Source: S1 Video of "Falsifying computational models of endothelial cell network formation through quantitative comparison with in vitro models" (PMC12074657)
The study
The authors film human endothelial cells in a tube formation assay, measure the cell pattern over time with an automated Fiji/ImageJ pipeline, and compare the measurements with three computational models.

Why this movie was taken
It is an example of the pipeline's output on one well. Immortalised human microvascular endothelial cells (HMEC-1) were plated on a Matrigel matrix (usually 10,000 cells per well; the density here is not stated). Phase contrast, 10X, fields stitched to show the full well, one image every 15 min for 24 h; clock in minutes at lower right. Colours are software labels, not fluorescence: branches cyan, lacunae (enclosed cell-free areas) outlined in yellow, nodes magenta, endpoints blue. Only lacunae above 4000 µm² are counted, and a watershed correction step is left out for the first hour. Single panel, no scale bar; the round well appears oval in the frame.

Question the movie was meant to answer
How do the arrangement of the cells and the number and size of branches and lacunae change, if at all, during 24 h after seeding?

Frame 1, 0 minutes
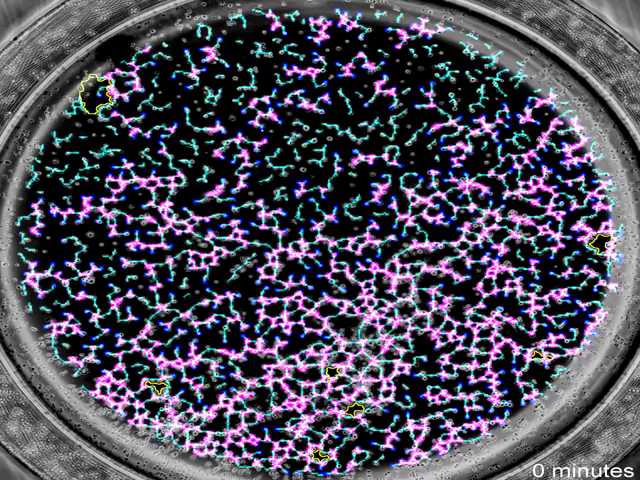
The system is a population of human microvascular endothelial cells (HMEC-1) on Matrigel, a soft gel rich in laminin and collagen IV that stands in for the basement membrane around capillaries. In other tube formation assays, endothelial cells grip such a matrix through integrins, spread, pull on the gel and on each other, and join end to end into cords that surround cell-free lacunae. What guides them toward each other is debated: candidates include matrix strain, secreted attractants, contact-dependent responses and cell elongation, which is why the authors test several models against measured branches and lacunae.

At 0 minutes the cells have not organised, and some in the most crowded zone look hazy, probably because they are still sinking or piled on one another. In the close-up they are small, round, phase-bright rings, with no clear spreading or protrusions, so the traced branches mostly join chance neighbours and should not be read as cords. Seeding is uneven: cells lie crowded and partly clumped in the lower half of the well, where the tracing links up into a fine mesh, and sparse in the upper half, where it breaks into short, isolated pieces. Only about seven gaps count as lacunae, mostly small. This uneven starting density will probably influence where a network forms first and how well it connects.

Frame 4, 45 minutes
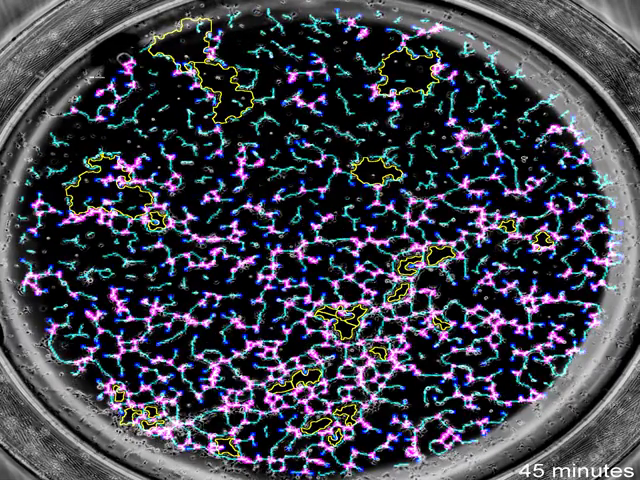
The cells are beginning to rearrange on the gel, and in the crowded lower half the fine initial mesh is opening into a coarser one. There, neighbouring cells draw into strands and leave wider bare patches: counted lacunae dip at 15 minutes, then rise to about twenty by 45. One gap at the upper edge of the crowded zone appears at 15 minutes and persists with a changing outline, so it is probably a real opening. Early attachment, protrusion and traction between touching cells would explain this speed, but individual protrusions cannot be resolved, and many cells still look round.

In the sparse upper half, cells remain mostly in short, separate pieces. The large lacunae drawn there shift or vanish between images and cross gaps between cells, so they are not yet enclosed by cords.

Hazy cells in the dense zone sharpen by 15 minutes, which fits cells sinking onto the gel or a pile spreading out, although a focus change could contribute.

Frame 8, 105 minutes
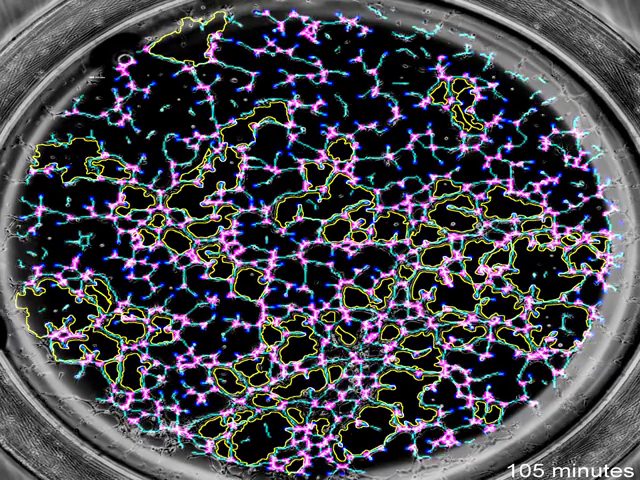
The cells are now joining into a connected network, and closure spreads outward from where they were most crowded, supporting the first note's guess about density. By 60 minutes, strands in the lower centre enclose a cluster of lacunae, several of which persist to 105 minutes with smoother, rounder edges. Closure reaches the right flank and parts left of centre mainly at 90 and 105 minutes, while the middle is enclosed only in patches, and counted lacunae rise to roughly 85. Watershed correction splits some openings, but new closed loops in the cell pattern show that the rise is not just software.

In the sparse upper part, short pieces have merged into longer, branched chains, still with many free ends and few loops. Cells there probably have wider gaps to bridge. Fewer isolated round cells and more drawn-out outlines suggest spreading and elongation, with contractile pulling probably straightening strands and widening gaps. Attractants or matrix strain could also guide the joining; the density pattern does not distinguish them.

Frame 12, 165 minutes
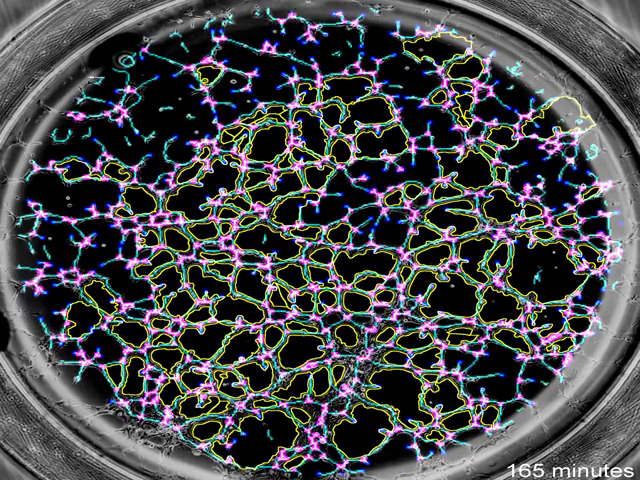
The endothelial cells are completing a nearly continuous network across the lower and middle well, with lacunae rising to roughly 130. Closure is patchy: left of centre, openings close mainly by 120 to 135 minutes, while much of the middle becomes enclosed only by 150 and the upper middle by 165. One wide space at the centre, outlined briefly at 105, has no outline from 120 to 165, with free-ended chains projecting into it.

Many new lacunae were already bare spaces bordered by cords with free ends, so joining the last gaps raises the count without cells having to clear much new area. In the lower left, a cord spans one wide space by 135 minutes and still divides it at 165. Cell elongation, protrusion and traction probably make such links, but the tracing cannot show which cell reached first.

Thick textured patches in the lower centre suggest unresolved cell clusters, possibly a source of cells for cords. Upper left, cells remain in open chains; lacunae drawn there and on the left flank at 105 do not persist, so the sparse cells have not yet sustained closed loops.

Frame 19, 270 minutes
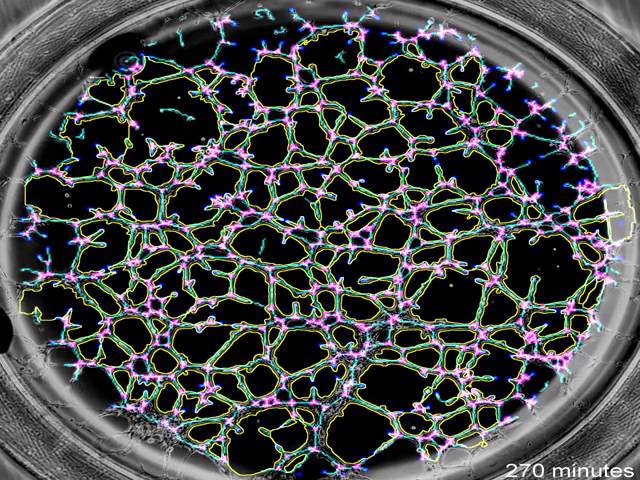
The endothelial cells have shifted from first joining up to remodelling: the network extends into the sparse margins while its older part coarsens. The two nearly cancel in number, with lacunae holding near 135 while their mean area grows by roughly 60%. Across the upper well, chains link mainly around 195 to 210 minutes into wide loops, which mostly persist, so low density delayed closure there without preventing it. Upper left closure is less certain, because some outlines there and at the side margins cross bare gel with no cord.

In the older network, narrow openings between parallel cords vanish left of centre and in the upper middle as neighbouring cords draw together into one. Small lacunae are lost and remaining borders look straighter. Cords under actomyosin tension, zipping together through cell-cell adhesion, would probably do this, although cell migration could contribute.

The wide central space stays unenclosed until 240 minutes and closes by 255; a strand then crosses it at 270. Right of it, a lacuna drops out only at 195, showing that one weak or undetected link can unenclose a region. A few isolated cells inside the upper left space barely move, so cues there evidently do not recruit every cell.

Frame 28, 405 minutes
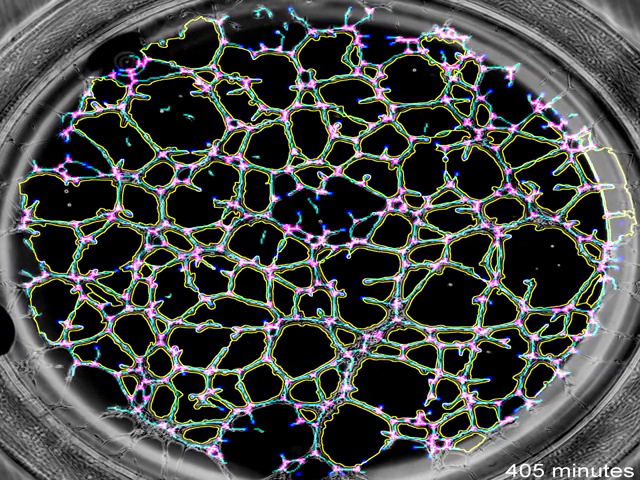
The endothelial network is now mainly coarsening, with fewer, larger lacunae between straighter cords; the count falls from about 137 to 116. Small loops disappear left of centre and in the middle as their borders merge or withdraw. The thick cell band in the lower centre narrows, and a clump of small openings near the right flank closes into a dense junction. Cell-cell adhesion and actomyosin tension would probably compact cells this way; migration along cords could also thicken junctions.

New links still form. Long, straight cords enclose the upper right margin by 360 minutes, and right of centre a slender strand divides a large lacuna by 390. Some bridges stay marginal: in the upper right middle, a thin, beaded strand meets its facing stub by 300 but shows no traced cells across much of its gap from 345. At 390 a different stub reaches across beside it, and at 405 only the first route is traced. Too few cells probably span this gap to settle on one path.

The middle opens at 405 with free cord ends, but only in this image, so lasting rupture is unproven. The bottom lacuna flickers between 315 and 360 and then stays unenclosed, which probably reflects marginal links or detection.

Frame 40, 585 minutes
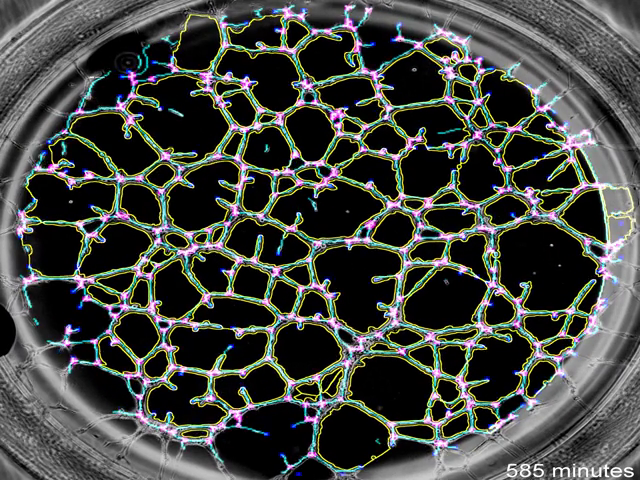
The endothelial network is coarsening more slowly: lacunae fall from about 116 to 101, and most main cords and junctions at 585 minutes can still be matched to those at 405, as though pull is now largely balanced across the mesh. The middle encloses again by 420 minutes and stays closed, so its opening at 405 was a brief or undetected gap. The strand that had divided it is cut off by 450, so two lacunae become one with the detached piece inside. The lower border of this space then straightens into a firm cord, as expected of cells shortening under tension.

Losses fall mainly on weak links. Below the middle lacuna, a thin, beaded strand is interrupted at 420 and 450 minutes and rejoins in between, then parts for good by 495, leaving its remnant hanging from the upper border beside a separate stub on the lower one. A link of so few cells can probably fail and re-form before it is lost. A triangular loop in the upper middle also closes early as its cords merge. Yet some tiny loops persist, so size alone does not decide which collapse; probably opposing cords hold them open.

The lower left margin loses enclosure by 555 minutes, through detached cords or poor edge tracing. Isolated cells inside lacunae still move little, probably lacking neighbours to pull on.

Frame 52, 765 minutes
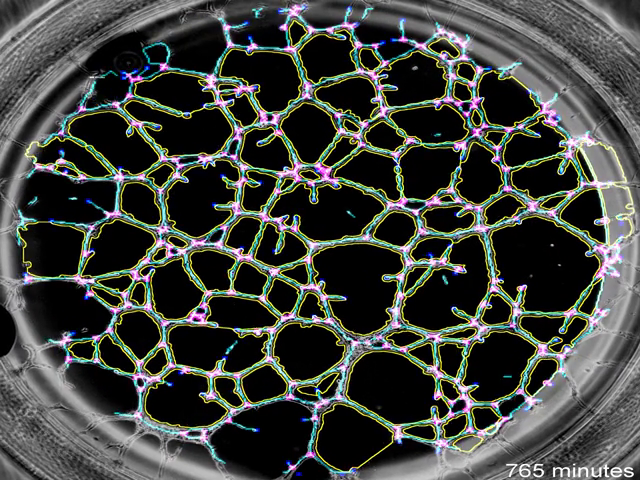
The endothelial network is still coarsening, by two routes: weak cords break, and neighbouring cords merge. Right of centre, the slender strand that had divided a large lacuna gives way by 645 minutes. It leaves a free-ended stub that persists to 765, so this is lasting rupture, probably because few cells carried the load.

Elsewhere, cords zip together without an obvious break. A four-sided loop left of centre flattens to a slit between about 645 and 705 minutes, small upper-middle loops compact into dense junctions, and paired cords on the right become one. Cell-cell adhesion and actomyosin tension would explain this shortening of total cord length; cells migrating along cords could add to it.

Local joining continues: in the upper left, a detached piece links to a nearby stub by 615 minutes, so some isolated cells are recruited after all, although a full crossing is unclear. Enclosure along the left margin flickers, so it does not show steady loss.

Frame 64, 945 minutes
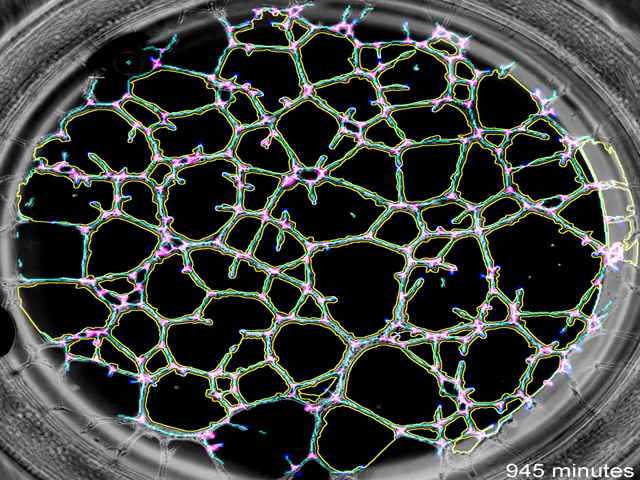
The endothelial network keeps its main mesh but goes on losing weak links. On the left, a cord dividing two lacunae detaches at its marginal end by 825 minutes, joining the spaces. Its remnant then shortens until 945. This slow withdrawal fits contraction resisted by attachment to the gel, or cells migrating back to the junction. Left of centre, another dividing strand thins, briefly seems to reconnect at 885, then ends as a stub, so weak links can probably fail and re-form before breaking.

Cords also merge: a small triangular loop right of the upper middle collapses, and the dense upper-middle junction loses one of its paired openings, probably through cell-cell adhesion and actomyosin tension.

Repair continues locally. In the upper left, the strand whose crossing was uncertain spans its lacuna by 945, and a side stub from the neighbouring cord joins it. Two anchors probably spread the load. Coarsening is therefore a net balance of losses over new joins.

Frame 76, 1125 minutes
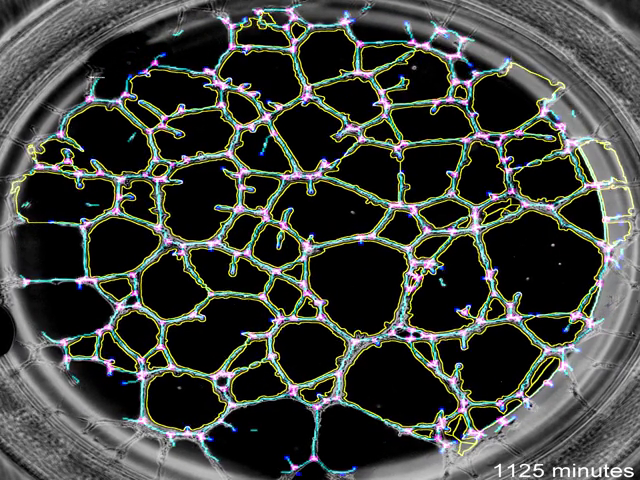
The endothelial network is now mostly maintaining its mesh, as main cords and junctions stay in place while slow coarsening continues at small loops. The last opening in the dense upper-middle junction shrinks and closes by 1095 minutes, leaving a single cord. Left of centre, a cluster of small openings at one corner compacts into one triangle by 1035. In the lower left and lower right, paired cords also draw into one. Cell-cell adhesion and actomyosin shortening would explain this gradual closure, though cells migrating along cords could contribute.

Weak links are more fluid. Right of the upper middle, a slender cord thins at one point from about 945 and parts by 1065; only the software's outline crosses the gap, which widens slowly as the ends draw apart. In the upper left, the crossing strand gains a short link to the cord beside it by about 1035, then loses its older upper anchor by about 1110, leaving a free end. Nearer the left margin, the stub of the cord lost earlier and a facing stub extend until they touch around 1035 to 1050, then separate. Cells at free ends can evidently still reach out, but a single contact often does not hold.

The bottom and lower left lacunae lose enclosure by 1005 while their main bordering cords remain, so this probably reflects weak or poorly traced margins.

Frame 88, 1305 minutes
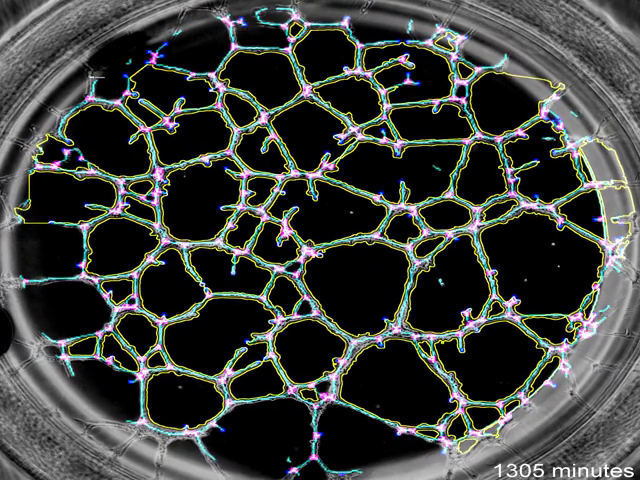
The endothelial network still keeps its main mesh but is losing weakly supported dividers, while a few new links form. Right of the upper middle, the two ends of the parted cord keep drawing back, until by 1275 minutes the two large lacunae beside it are drawn as one. A stub stays on each anchor, as expected if a few tense cells shortened after the break. Near the upper margin, a second divider ends freely from about 1215. On the right flank, another has a free end at 1275 but is attached again by 1305, so a single image cannot prove rupture. Left of centre, a strand thins to a bead at one end and persists, so thinness alone does not predict imminent failure.

Small loops also close: one at a left-side junction stays open until 1260, then compacts into a dense node by 1275, and the knotted cord right of centre smooths into one. Cell-cell adhesion and actomyosin contraction probably drive this, perhaps with migration along cords.

Just below that left-side junction, facing stubs lengthen and bridge by 1230 and leave a link at 1305, probably through protrusion across a short gap. Late cells can therefore still join, but coarsening outweighs repair.

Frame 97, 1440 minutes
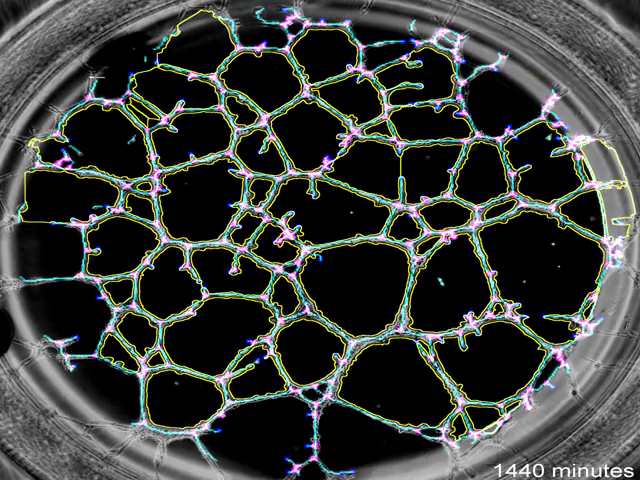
By 24 hours the endothelial network is slowly coarsening, not fixed, although its main cords and junctions still match those at 1305 minutes. On the lower right flank, a slender divider parts at 1380, touches again at 1395 and stays open from 1410, joining two large lacunae between facing stubs, probably because few cells carried its tension. Small loops also close: paired cords in the upper right become one, a small triangle below the middle is lost, and at the left-side junction the upper opening narrows to a slit while the one below the new link stays open. Cell-cell adhesion and contraction, perhaps with migration, would explain these.

The cord that parted right of the upper middle has not visibly re-formed; the line between its stubs is a watershed split without traced cells. The upper right loses enclosure although its cords remain. The thin, beaded strand left of centre survives.

Overall, cells first joined into many small lacunae, then merged cords and lost weak links, leaving fewer, larger ones.

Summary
HMEC-1 endothelial cells on Matrigel built a network by joining to neighbours, then remodelled it by merging and breaking cords. At 0 minutes they were round, unorganised and denser in the lower half. By 45 to 105 minutes the crowded cells drew into strands, and loop closure spread outward. By 165 minutes a mesh with roughly 130 lacunae covered most of the lower and middle well; the sparse upper cells linked into wide loops mainly around 195 to 210, and a wide central space closed by 255.

From about 300 minutes coarsening dominated: neighbouring cords zipped together, small loops compacted into junctions and slender dividers parted (by 495, 645, 1065 and 1410 minutes), some after breaking and rejoining. A few links formed late, as by 1230, but losses outweighed them. From 585 minutes most main cords stayed in place, so the network at 1440 was slowly changing rather than finished. Adhesion and actomyosin tension probably drove this, perhaps with migration along cords; the movie measures neither force nor molecules. In carcinoma cells on Matrigel, narrow clusters likewise break and retract so that holes merge, and blocking myosin II slows hole growth (PMC6834294).

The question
The cells changed from scattered individuals into a connected mesh, then a coarser one. Counted from the drawn outlines, lacunae rose from about seven at 0 minutes to roughly 130 at 165, held near 135 until 300, then fell to about 100 at 585, 76 at 945 and 53 at 1440. Mean lacuna area grew about fivefold between 165 and 1440. Branches began as many short pieces (0), became linked (165), then fewer, longer and straighter (585, 945, 1440), and the area marked as nodes fell by about two thirds after 165.

The movie answers clearly for the direction of change in this well, but only approximately for numbers. Early branches often join chance neighbours, watershed correction is omitted for the first hour and later draws some borders without cells, small openings are uncounted and marginal lacunae flicker. No values are displayed, and one well cannot show variation.

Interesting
1. Starting density set when loops closed, but apparently not final mesh size: by 1440 minutes the initially crowded lower half holds the largest lacunae and a larger mean area than the upper half, although medians are similar. Mechanical balance or cell redistribution could set the spacing. Moderate confidence; test with seeding gradients and tracked, labelled nuclei.

2. Loops were lost by cord merging or by rupture of slender dividers, yet one thin, beaded strand left of centre survived to 1440, and a beaded bridge in the upper right middle strengthened into a cord by about 825. Load and anchorage may matter more than thickness. Confident of both routes, unsure of the cause; test with laser cutting to measure recoil, traction imaging, myosin inhibition and VE-cadherin blocking.

3. Several isolated cells inside lacunae barely moved for hours, while facing stubs bridged a short gap by 1230 minutes. Effective guidance may be short-range, but the isolated objects could be dead or poorly attached cells. In simulations of mechanical cell-matrix feedback, strain bridges lacunae in a similar way (PMC4133044). Low confidence; test with viability dye and cells placed at set distances from cords on gels of different stiffness.

